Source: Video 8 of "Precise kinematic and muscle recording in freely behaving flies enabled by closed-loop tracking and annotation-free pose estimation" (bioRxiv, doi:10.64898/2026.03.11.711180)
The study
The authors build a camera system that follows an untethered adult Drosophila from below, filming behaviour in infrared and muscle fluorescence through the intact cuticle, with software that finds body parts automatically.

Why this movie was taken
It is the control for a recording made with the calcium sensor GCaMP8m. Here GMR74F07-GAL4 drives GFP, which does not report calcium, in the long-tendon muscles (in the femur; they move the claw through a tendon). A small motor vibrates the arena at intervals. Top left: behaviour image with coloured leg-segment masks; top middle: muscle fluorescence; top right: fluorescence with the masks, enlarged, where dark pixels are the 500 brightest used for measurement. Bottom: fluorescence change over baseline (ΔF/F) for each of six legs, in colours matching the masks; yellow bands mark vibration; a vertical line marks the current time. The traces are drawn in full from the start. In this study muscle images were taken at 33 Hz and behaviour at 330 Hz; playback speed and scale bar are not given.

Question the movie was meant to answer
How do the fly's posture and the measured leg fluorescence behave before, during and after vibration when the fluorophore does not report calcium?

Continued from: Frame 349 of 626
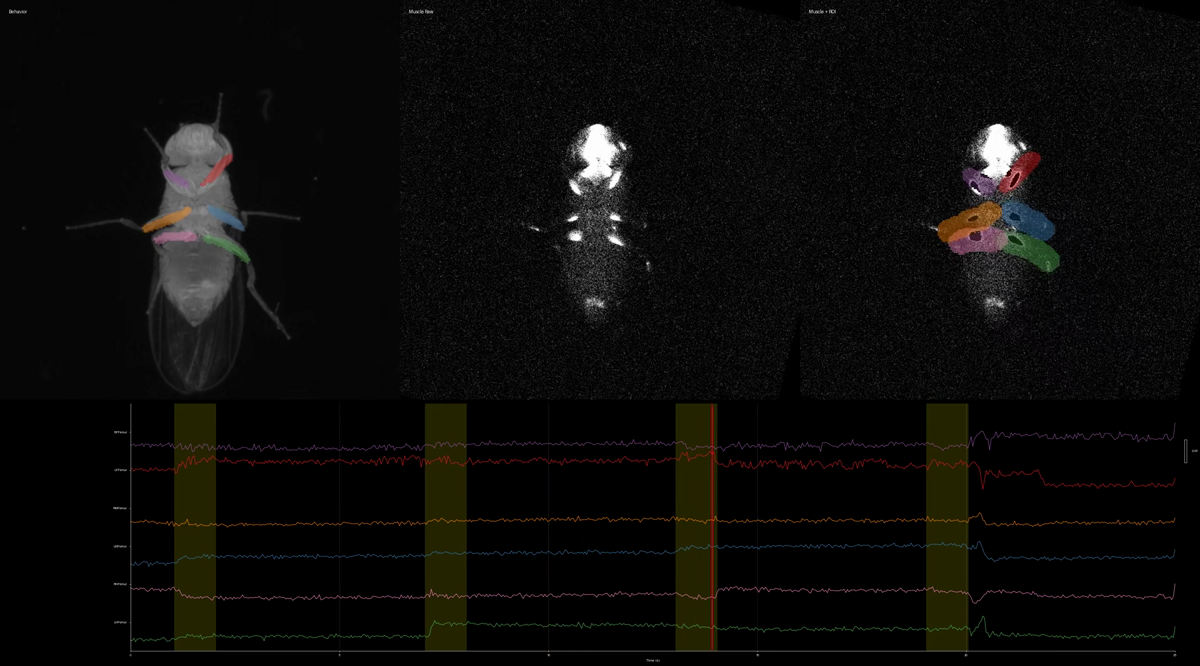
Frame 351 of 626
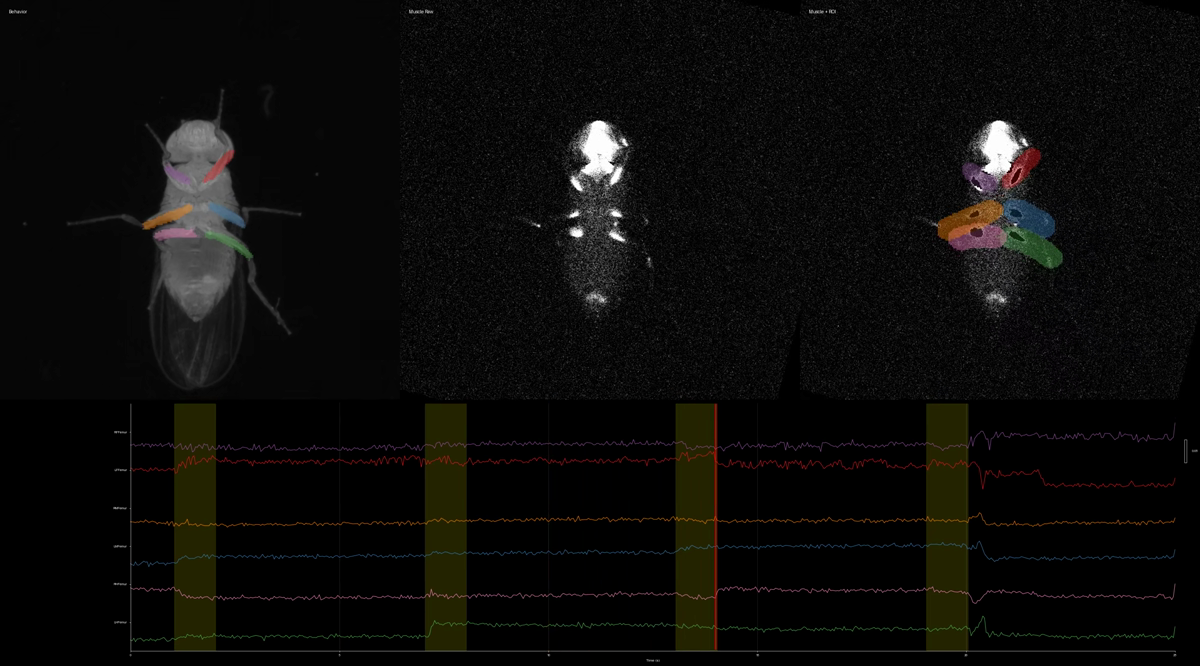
The fly reaches the end of the third vibration without a new step: all six feet stay planted, and the right foreleg keeps the inward position it took moments earlier. The whole body advances slightly, but so do the specks on the arena, so this is the view realigning rather than locomotion. As the earlier bouts did, this one probably leaves a stable stance for tonic muscle activity and foot adhesion to hold.

Left foreleg ΔF/F drops back from its late-vibration rise, and right hindleg ΔF/F begins stepping up at or just after the cursor, with neither foot visibly displaced. These opposite changes in GFP brightness at vibration offset are not evidence of calcium decay or muscle activation. They may reflect slight settling of the head and trunk as shaking stops, altering glow near the foreleg and femur depth at the rear, though any such movement is too small to confirm here.

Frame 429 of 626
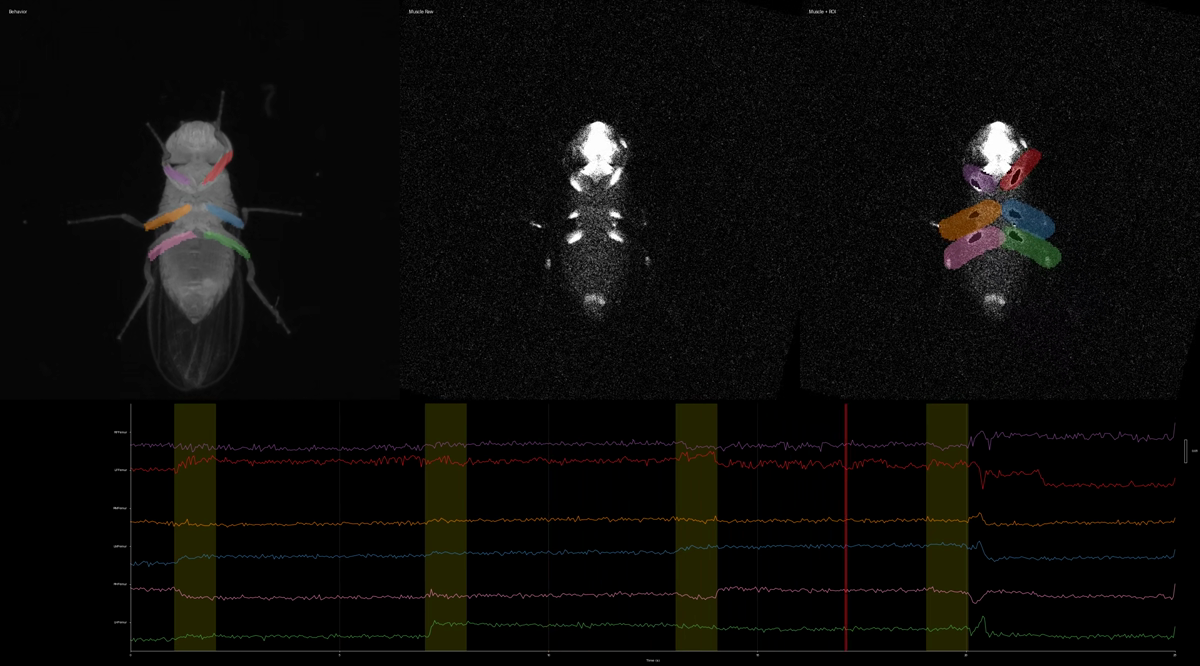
The fly steps with its right hindleg around the end of vibration or just after it, completing a wider, nearly symmetrical rear stance. The femur swings rearward and the foot lands farther out and back, mirroring the left hindleg's earlier step, while the other five feet stay planted. Loss of vibration, or a delayed response to it, probably prompted the step, though it could be spontaneous. The fly then holds this stance through the quiet period.

This step explains the right hindleg's ΔF/F rise better than the slight body settling I suggested earlier. The femur separates from the midleg mask, and a distal femoral GFP spot appears, as it did on the left. ΔF/F then stays near its new level while the leg is still. Both hindlegs thus show the same pairing of rearward step and lasting rise, without calcium reporting, which supports muscle angle, depth or mask overlap as the cause. Right midleg ΔF/F stays level, so the change is local to the leg that moved.

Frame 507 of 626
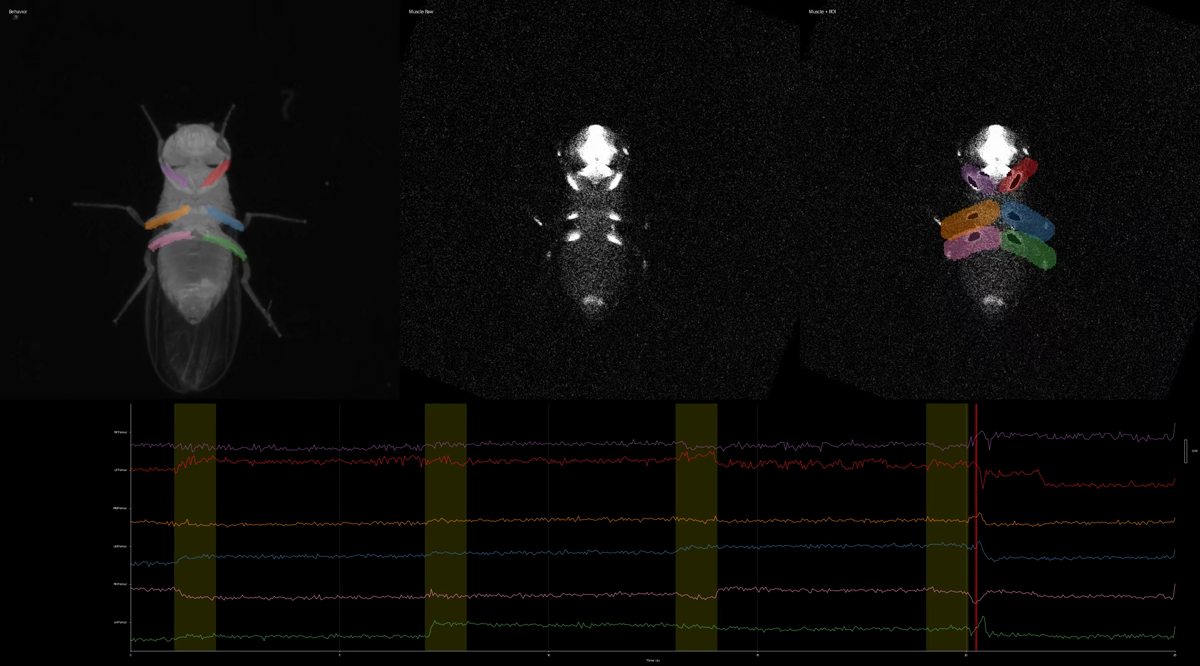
The fly stays braced through the quiet period and the fourth vibration, then readjusts its front end as the shaking stops: movement is first seen within about 0.1 s of offset. It draws its left foreleg inward and back while the trunk yaws about five degrees, head end toward the fly's right, then replants the right foreleg farther outward and forward, giving a more symmetrical front stance. The mid- and hindleg feet stay planted with the arena specks. The yaw carries the head back past its starting line, more than undoing the leftward shift from the first response. Loss of vibration probably triggered the movement, as it may have for the right hindleg step after the third bout, but it could be spontaneous.

Right foreleg ΔF/F climbs with the movement. Right hindleg ΔF/F dips although its foot is planted, as its femur again overlaps the midleg mask and its distal spot fades, wiping out the rise that followed its own step. These GFP shifts fit altered femur angle, mask overlap and head glow. The movement has probably not finished, since larger swings in several traces lie just ahead of the cursor.

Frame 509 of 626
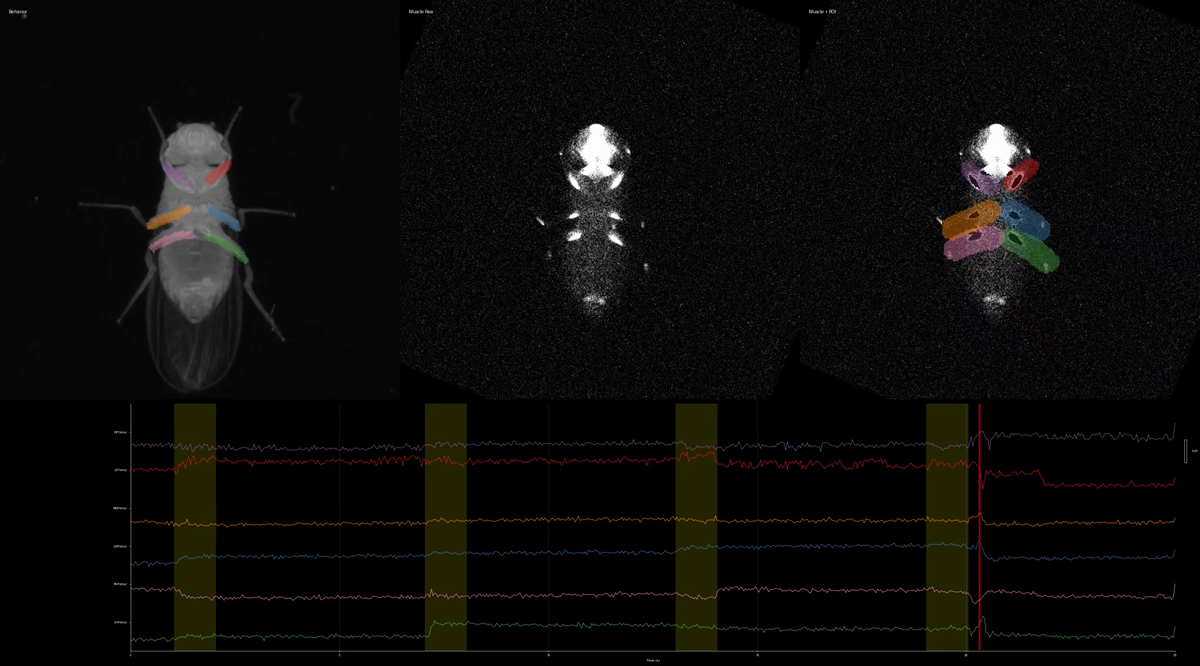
The fly's readjustment after vibration reaches a midleg: it shifts its left midleg foot inward and forward, while the other five feet stay essentially planted with the arena specks. The trunk meanwhile slides a little farther toward the fly's right and keeps yawing that way, confirming that the movement was unfinished. Carrying the body over planted feet probably stretched the left midleg outward, so stepping it in would restore a more comfortable joint angle and share the load. Proprioceptors may prompt such a step, although the whole sequence could be spontaneous.

The left midleg femur looks shorter from below, as if tilted, and its distal GFP spot becomes clearer. Both midleg traces rise briefly around the cursor, although the right foot is not seen to step, so altered femur angle or depth as the trunk moves explains this better than muscle activity. Right hindleg ΔF/F starts recovering from its dip. These quick changes resemble transients, yet GFP cannot report calcium, so brevity alone does not identify a muscle response.

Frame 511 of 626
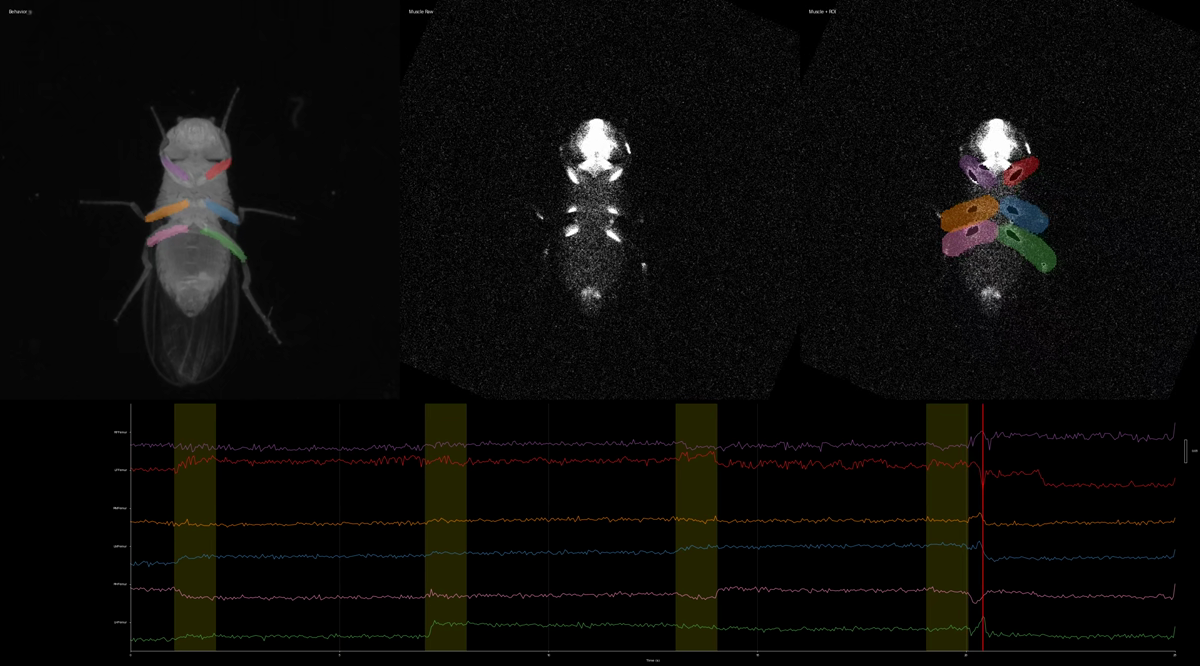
The fly carries its readjustment to the left foreleg, reaching that foot well forward and slightly inward and reversing the backward placement it made just after the vibration. The other five legs show no comparable step, while the trunk itself advances over the planted feet by about a tenth of a head width, measured against the arena specks, and keeps shifting toward the fly's right. Reaching forward probably restores front support as the body weight moves ahead, with proprioceptors helping to decide which leg moves next, but a spontaneous step looks the same.

Left foreleg ΔF/F falls sharply just as that leg extends, probably because fewer sampled pixels lie on the head glow and the femur has tilted. A GFP streak beside the head, outside the mask, lengthens and may belong to the same leg. Left hindleg ΔF/F instead spikes: its foot is still planted while the trunk moves ahead of it, so the femur is left trailing and its distal spot contributes sampled pixels. Opposite, rapid changes in two legs thus arise without calcium reporting, here as large as the earlier steps.

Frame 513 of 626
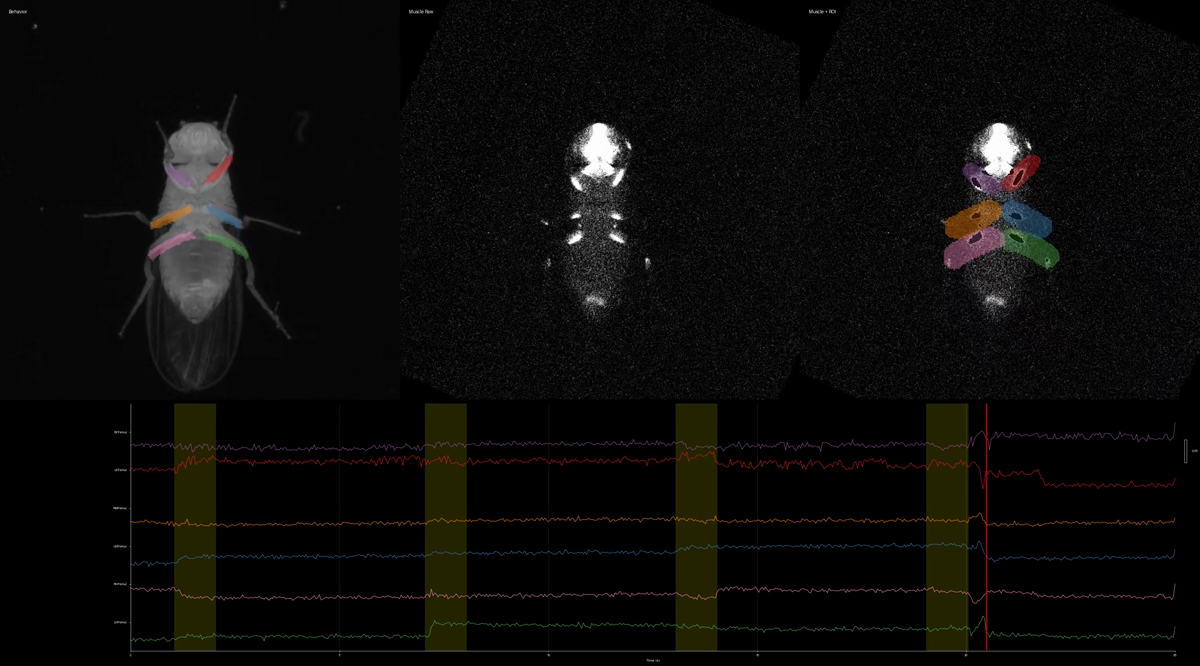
The fly's readjustment moves to the rear: it steps its left hindleg forward, largely undoing the rearward placement made during the second vibration. The left foreleg foot also shifts slightly inward and forward. Measured against the arena specks, the other four feet stay planted while the trunk advances over them. Carrying the body forward would leave the left hindleg trailing and overextended, so proprioceptors probably help trigger its step, although a spontaneous step cannot be excluded.

The left hindleg femur swings from rearward to more sideways, and its ΔF/F falls steeply from its spike, with the plotted trace settling just ahead near its original level. The rearward step brought the lasting rise and the forward step removes it, a strong sign that leg geometry sets this offset. Left foreleg ΔF/F rebounds as that femur rotates and its sampled muscle spot lengthens, while left midleg ΔF/F drops without that foot stepping, probably because the trunk's advance changes its femur angle or depth.

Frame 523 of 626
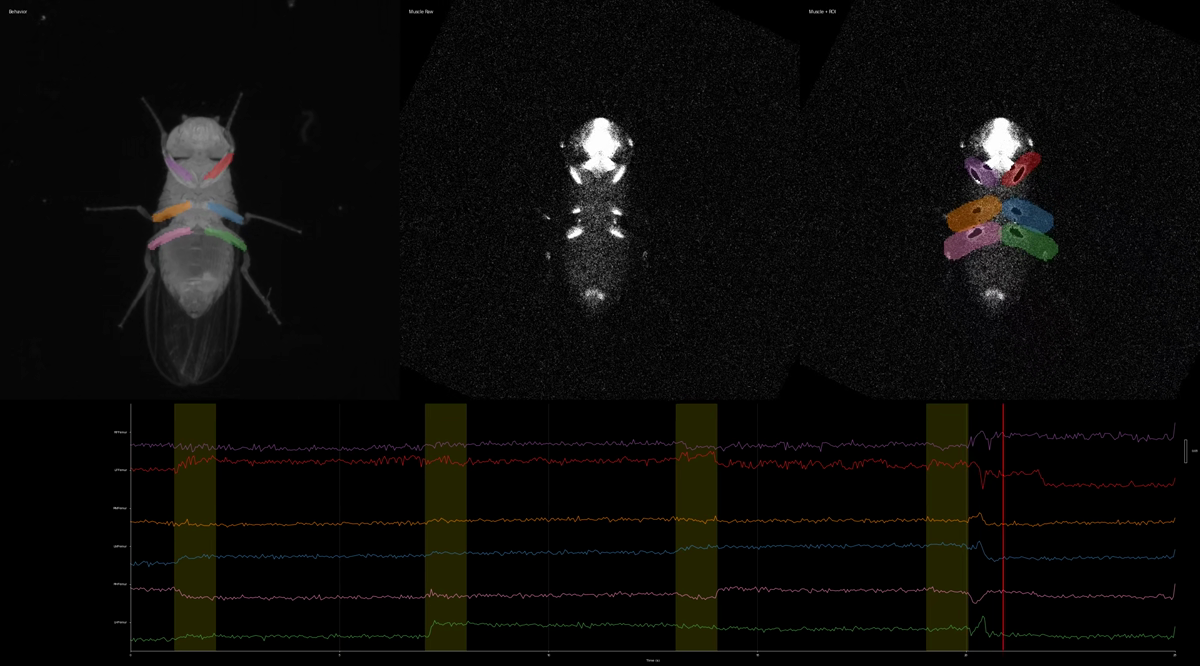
The fly finishes its readjustment with two legs moving together early in this interval. It swings the right foreleg forward and outward to give a nearly symmetrical front stance, while the left hindleg completes its forward step and comes slightly inward. The other feet stay planted and the trunk creeps a little farther forward, so these movements probably restore support beneath it, with proprioceptors perhaps helping to pair a foreleg with the opposite hindleg. Within about 0.2 s all six feet are down and the fly is still; the small shift of the whole body late on is the view being realigned, since the arena specks shift too. The whole sequence of steps since the vibration ended has taken just over half a second.

Right foreleg ΔF/F dips briefly during its swing, then settles above its pre-readjustment level while the leg is held forward. A GFP streak appears beside the head on that side, mirroring the left one, which strengthens the idea that these streaks belong to the forelegs. Part of its proximal muscle also lies outside the mask.

Left hindleg ΔF/F completes its fall as that foot comes forward, then holds near its original level, and its distal GFP spot fades. The planted right hindleg keeps its ΔF/F nearly level although its distal spot also fades, so the trace depends mainly on the brighter proximal tissue.

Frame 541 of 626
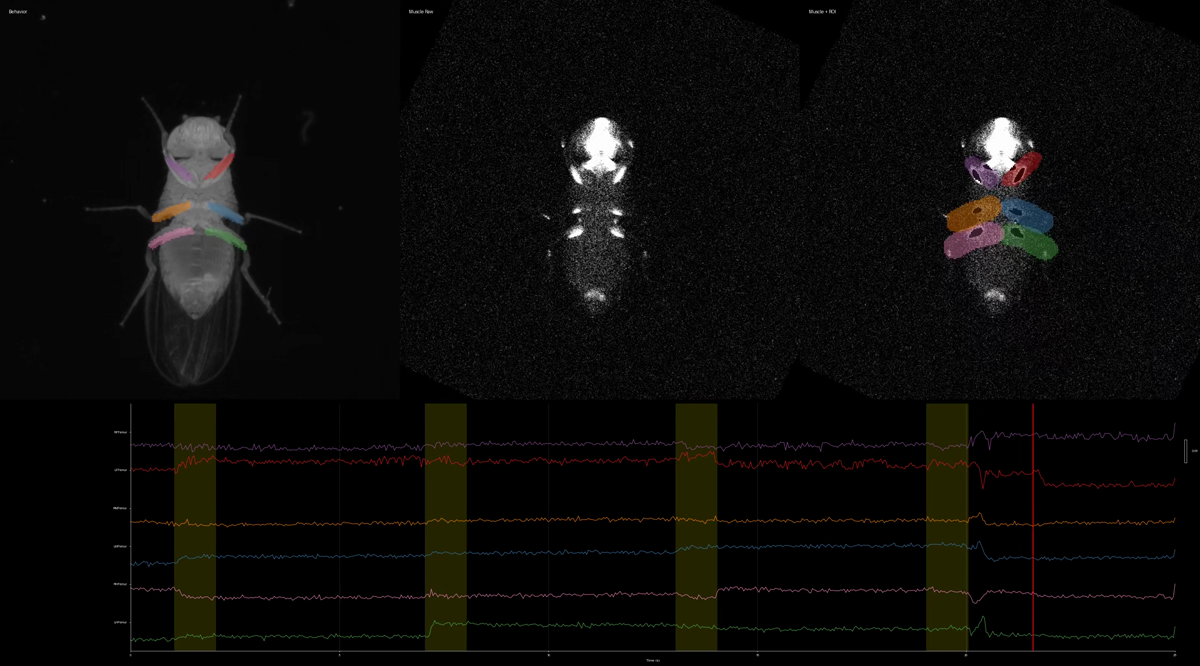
The fly has come to rest in its new, more symmetrical stance: all six feet stay essentially planted and the trunk holds its position with no further vibration. The burst of stepping has therefore ended, probably because weight is again spread over legs at joint angles the fly can hold, leaving proprioceptors little to correct. Tonic muscle activity and foot adhesion probably maintain the stance, though GFP cannot report either.

With the legs still, the large ΔF/F swings stop too. The right foreleg stays above its level before the readjustment, the left midleg stays lower, and the left hindleg stays near its original baseline. Each leg thus keeps a new GFP level set by the stance, as after the earlier vibrations. Only the right hindleg drifts slightly downward, while its foot creeps forward by a few hundredths of a head width, which suggests a slow slide that also turns the femur a little. The left foreleg remains level, although its plotted trace falls just ahead of the cursor.

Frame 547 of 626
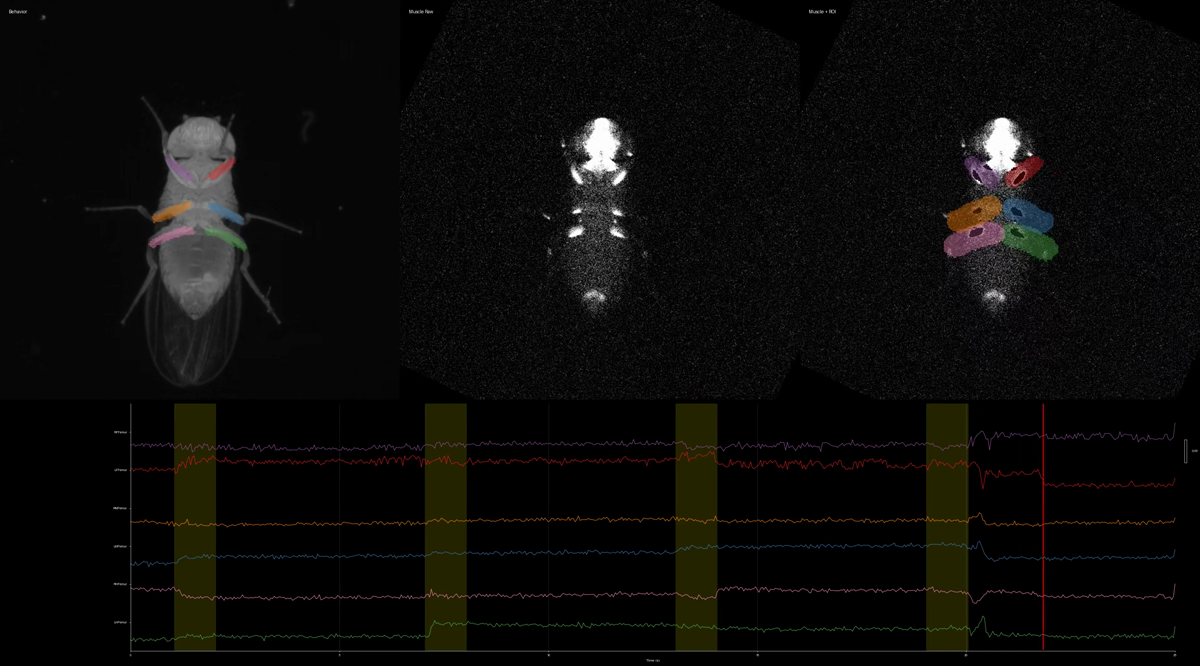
The fly breaks its rest with a movement confined to the left foreleg: the leg is unchanged at first, then late in the interval its foot is drawn back toward the head, either sliding or lifting. The other five feet and the trunk stay in place. No vibration is playing, so this is probably spontaneous or a delayed correction of the new stance, and the earlier rest was a pause rather than the end of adjustment.

As the foot retracts, the left femur swings slightly more sideways, its sampled muscle patch shrinks, and the GFP streak beside the head becomes brighter and comes nearer to the femur mask, as if the leg had folded. Left foreleg ΔF/F drops abruptly at the same moment, while the other traces stay nearly level. The drop probably reflects changed femur angle or depth and less overlap with head glow, not muscle relaxation. This trace also fell when the foot reached forward, so foot direction alone does not predict the sign.

